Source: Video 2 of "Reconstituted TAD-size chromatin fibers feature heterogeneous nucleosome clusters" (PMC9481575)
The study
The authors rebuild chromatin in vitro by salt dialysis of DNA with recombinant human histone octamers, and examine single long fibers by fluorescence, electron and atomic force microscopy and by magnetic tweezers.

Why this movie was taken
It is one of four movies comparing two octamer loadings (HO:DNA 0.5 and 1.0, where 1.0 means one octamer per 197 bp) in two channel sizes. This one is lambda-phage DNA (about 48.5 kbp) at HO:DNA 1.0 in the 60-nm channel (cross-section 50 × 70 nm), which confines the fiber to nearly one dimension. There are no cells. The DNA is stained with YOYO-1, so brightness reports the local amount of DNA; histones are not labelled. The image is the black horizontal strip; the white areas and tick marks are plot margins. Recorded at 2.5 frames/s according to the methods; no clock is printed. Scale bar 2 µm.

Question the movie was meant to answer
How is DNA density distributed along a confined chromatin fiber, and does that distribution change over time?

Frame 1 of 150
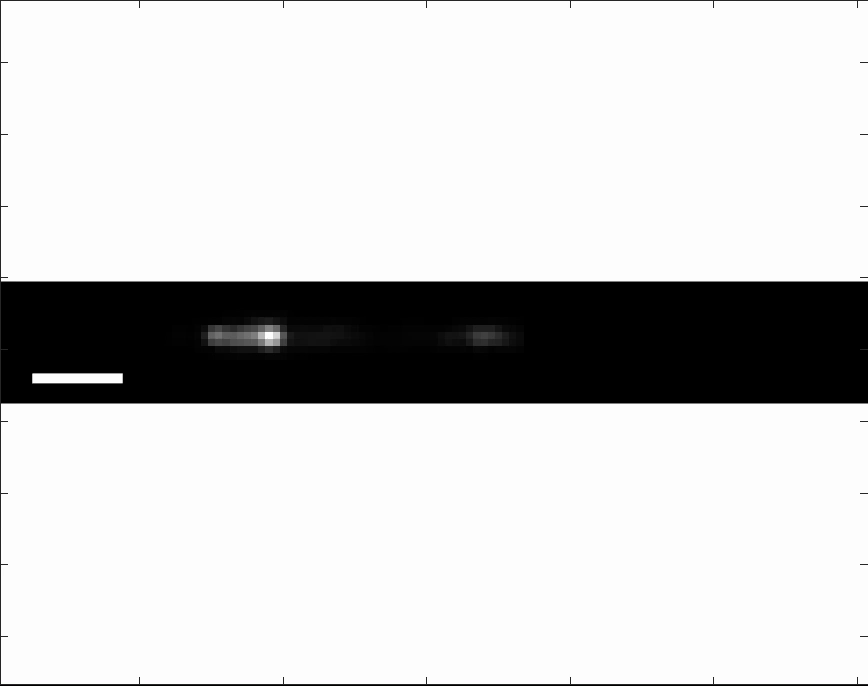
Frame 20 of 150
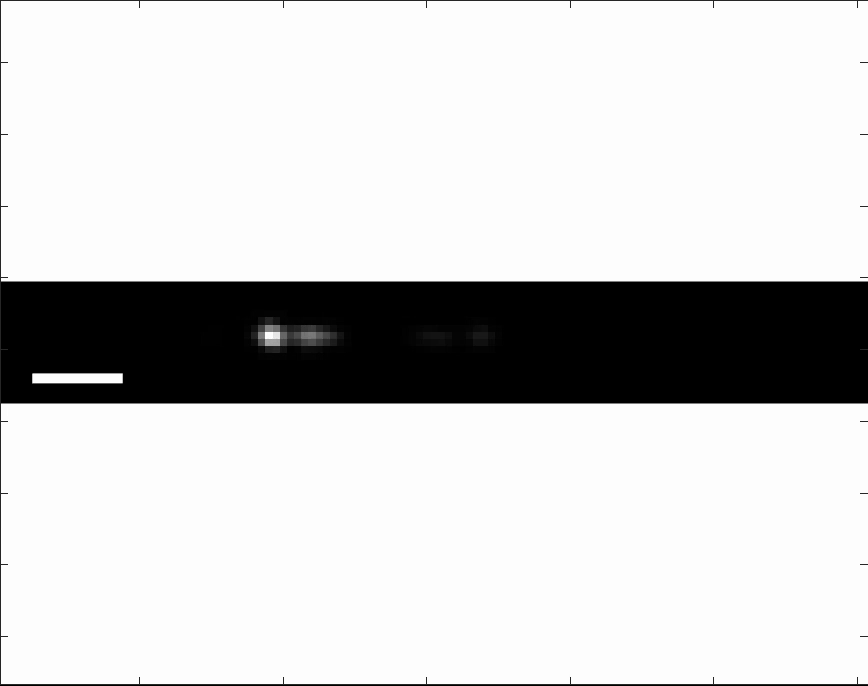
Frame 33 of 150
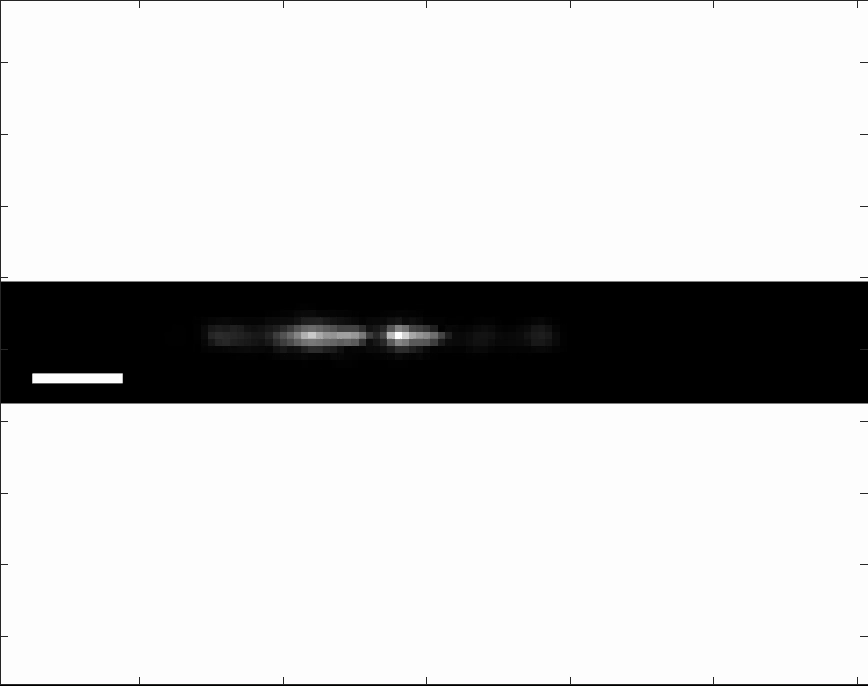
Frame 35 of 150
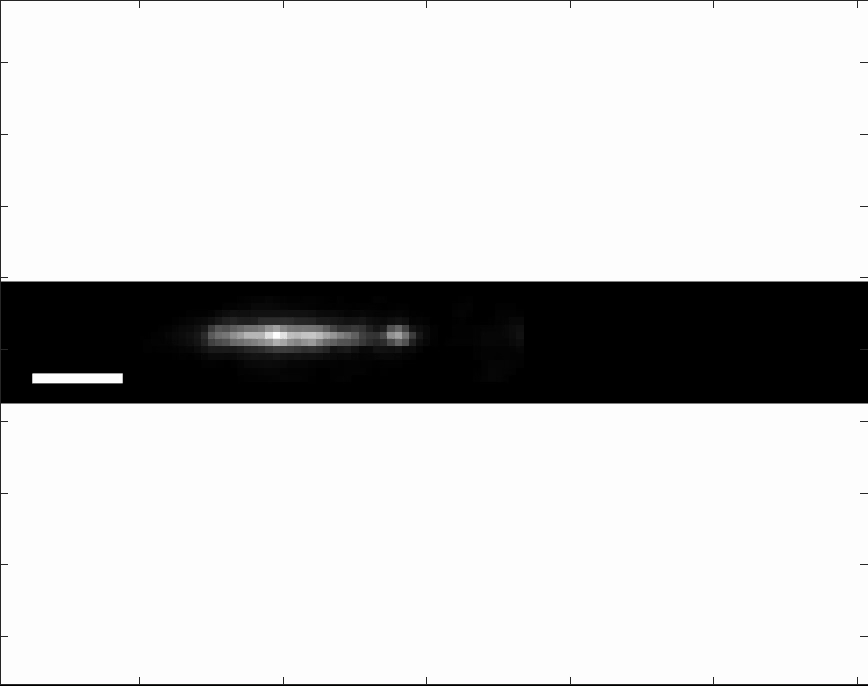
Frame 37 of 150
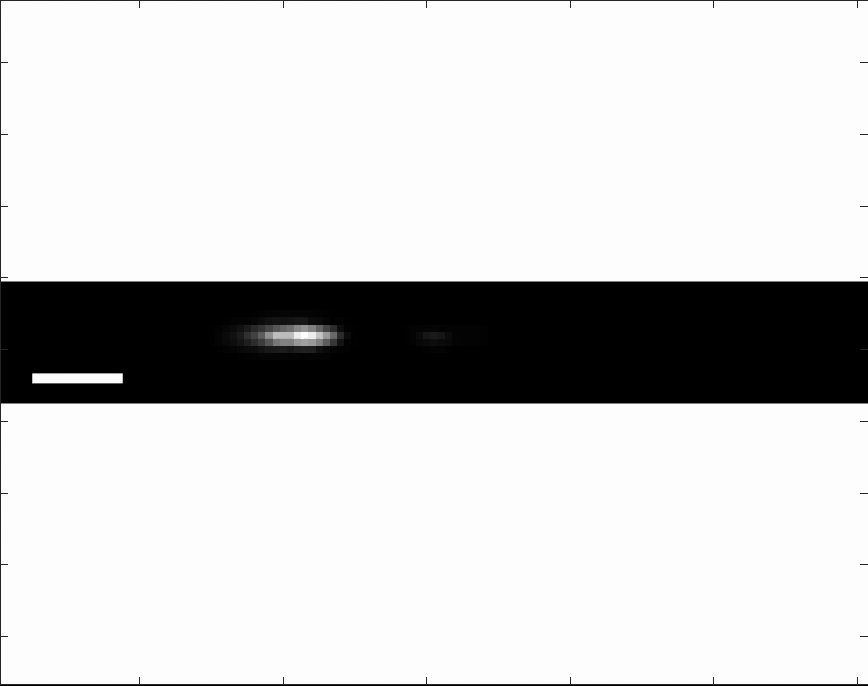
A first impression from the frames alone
DNA repeatedly gathers at the same few channel positions, even after leaving them. Seen: the outer site carries a focus at nearly the same place in frames 1, 5, 9, 13, 18, 20, 22, 56, 64, 86, 105, 118, 128, 137 and 145. It is emptied around frames 40 and 81, or at the end, and refills in between. Inner sites recur in the same way. The notes measured about 83% of foci within 0.2 µm of eight positions covering 40% of the range. Inference: a freely sliding fiber should not keep returning to laboratory-fixed positions, even if its own nucleosome clusters were permanent. Weak wall adsorption, channel width irregularities or charge patches could create a landscape of traps. If so, much of the apparent domain structure belongs to the fiber-channel pair and not to chromatin alone.

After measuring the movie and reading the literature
Chromatin blobs keep returning to fixed positions
In a one-minute movie of a single chromatin fiber in a nanochannel, bright DNA blobs kept reappearing at the same few places, so this fiber was probably held rather than drifting freely, but the movie cannot show whether the channel wall or the fiber's own structure sets the places.

First, what could not be tested: no flow pulse, second fiber, bare DNA or empty-channel image exists for this channel, so the proposed trap landscape has no direct test here.

The movie shows one lambda-DNA chromatin fiber in a 60-nm channel for 60 s. Its bright blobs do come back to the same places. I found 426 foci in 150 frames, gathered at eight positions. The first reader's figure overstates this, because uniform foci give 54% when sites are picked afterwards, but sites taken from half of the movie's blocks predict 75% of foci in the rest, against 59% when tracks are jittered.

Leaving is rarer and less complete than described. The outer site falls below 8% of displayed light in 13 of 150 frames. In 7 of those 13 some light stays at the site; in 6 none does. Inner blobs keep their places meanwhile: 76% of 29 foci against 48% expected (p 0.001), though the six fully absent frames alone give only p 0.06. Holding at the outer site alone therefore does not explain the pattern. Frames are not rendered alike, so brightness is not DNA amount.

Is the fiber held? Bare lambda-DNA in a wider silica channel diffuses freely. Simulated motion at that rate is as still as this fiber in 1-5% of runs on each of three measures. A ten-fold slower free fiber is as still in 4-41%, so it is not excluded, and the flat displacement curve I first relied on is weak evidence. I put holding by any cause at about 65%, for this fiber.

Recurrence beyond jitter appears in all three other movies on two tests, but Movie 4 fails the stricter ones, and motion in the two 125-nm movies is compatible with slow diffusion. No pair of movies shares positions beyond chance, which speaks, with low power, against a camera pattern.

Channel traps, or pins plus the fiber's own clusters? Channel coordinates describe foci best in Movies 1 and 2, fiber-scaled ones in 3 and 4. One blob moved from one site to the next and stopped. That is one event, and does not decide.

The paper reports clutch dynamics and no significant sticking, without plotting positions over time. Its nanochannel methods mention no coating. Wall adhesion of protein-bearing DNA in nanochannels is known; several recurrent positions within one chromatin fiber are what is left as new. The value is mainly a caution about reading this movie as free motion.

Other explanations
1. Fiber pinned at one or a few points with its own lasting clusters (about 37%). For: 7 of 13 empty frames keep light at the outer site. Against: inner foci keep their places when the outer site is empty (76% v 48%, 29 foci, p 0.001), so one pin at the outer site is not enough; in the 6 fully absent frames this is only p 0.06. 2. Several channel traps, as the finding says (about 28%; together with rival 1 this is the 65%). For: lab coordinates concentrate foci best in Movies 1 and 2 (0.0100 v at most 0.0089 and 0.0079); in one event bright signal moves from px 57 through 60 to 64-66 and stays (frames 77-85). Against: length-scaled coordinates do better in Movies 3 and 4 (0.0130 v 0.0114; 0.0079 v 0.0067); all such alignments carry noise from the rendering. 3. Slow free fiber with lasting clusters (about 20%). For: D at or below 0.01 not excluded; Movie 3's centre shifts 1.68 um and Movie 4 fits D 0.03. Against: out-of-sample recurrence in the main movie. 4. Camera or processing pattern (about 15%). For: changing rendering and one-pixel drops. Against: 0 of 6 movie pairs share positions beyond a warp null at any shift up to 16 px (p 0.22-0.68; low power), and no 8-px period. The drift of the outer focus by 0.6 px argues against a strict camera column, and equally is not common stage drift, since other sites do not co-drift.

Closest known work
PMC6030079 (opened): YOYO-stained lambda-DNA in 100-nm silica nanochannels diffuses freely; with ligase it shows stalls ascribed to 'temporary adhesion to the channel wall' and subdiffusion as if 'retarded by binding traps'. Same: wall adhesion with protein present. Different, and what is left as new: a chromatin fiber with several recurrent positions within one molecule, in a movie offered as free dynamics. PMC9481575 (source, opened): same movies, no recurrence reported. PMC3057976 (opened by keyword only): internal fluctuations of naked DNA; no fixed sites in the passages seen. PMC4395267 (abstract only): DNA in nanochannels moves enough to need kymograph alignment. Source ref. 27 (T4 chromatin) was not found and is unchecked.

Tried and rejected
A check measured the white margin and was discarded. Halo tests in a check used a misplaced axis and strip borders; not used. The MSD plateau (1.8 um2 at 5 frames, 2.0-2.4 to 75) was my main evidence for holding; simulation shows the plateau alone is weak for one trajectory (25% of static and 5% of D 0.105 runs are as flat), and the joint three-measure score is uncalibrated (1.4% even at D = 0), so I use the single measures. The 83%/40% figure alone was rejected: uniform foci reach 54%. Spacing of about 10.7 px shared across movies, and zero-shift matches: not supported. Movie pair r of 0.58 (2 and 3) at a free shift is within the null (p 0.22). Common stage drift: rejected. Duplicate frames: none in the main movie, one pair in Movie 4.

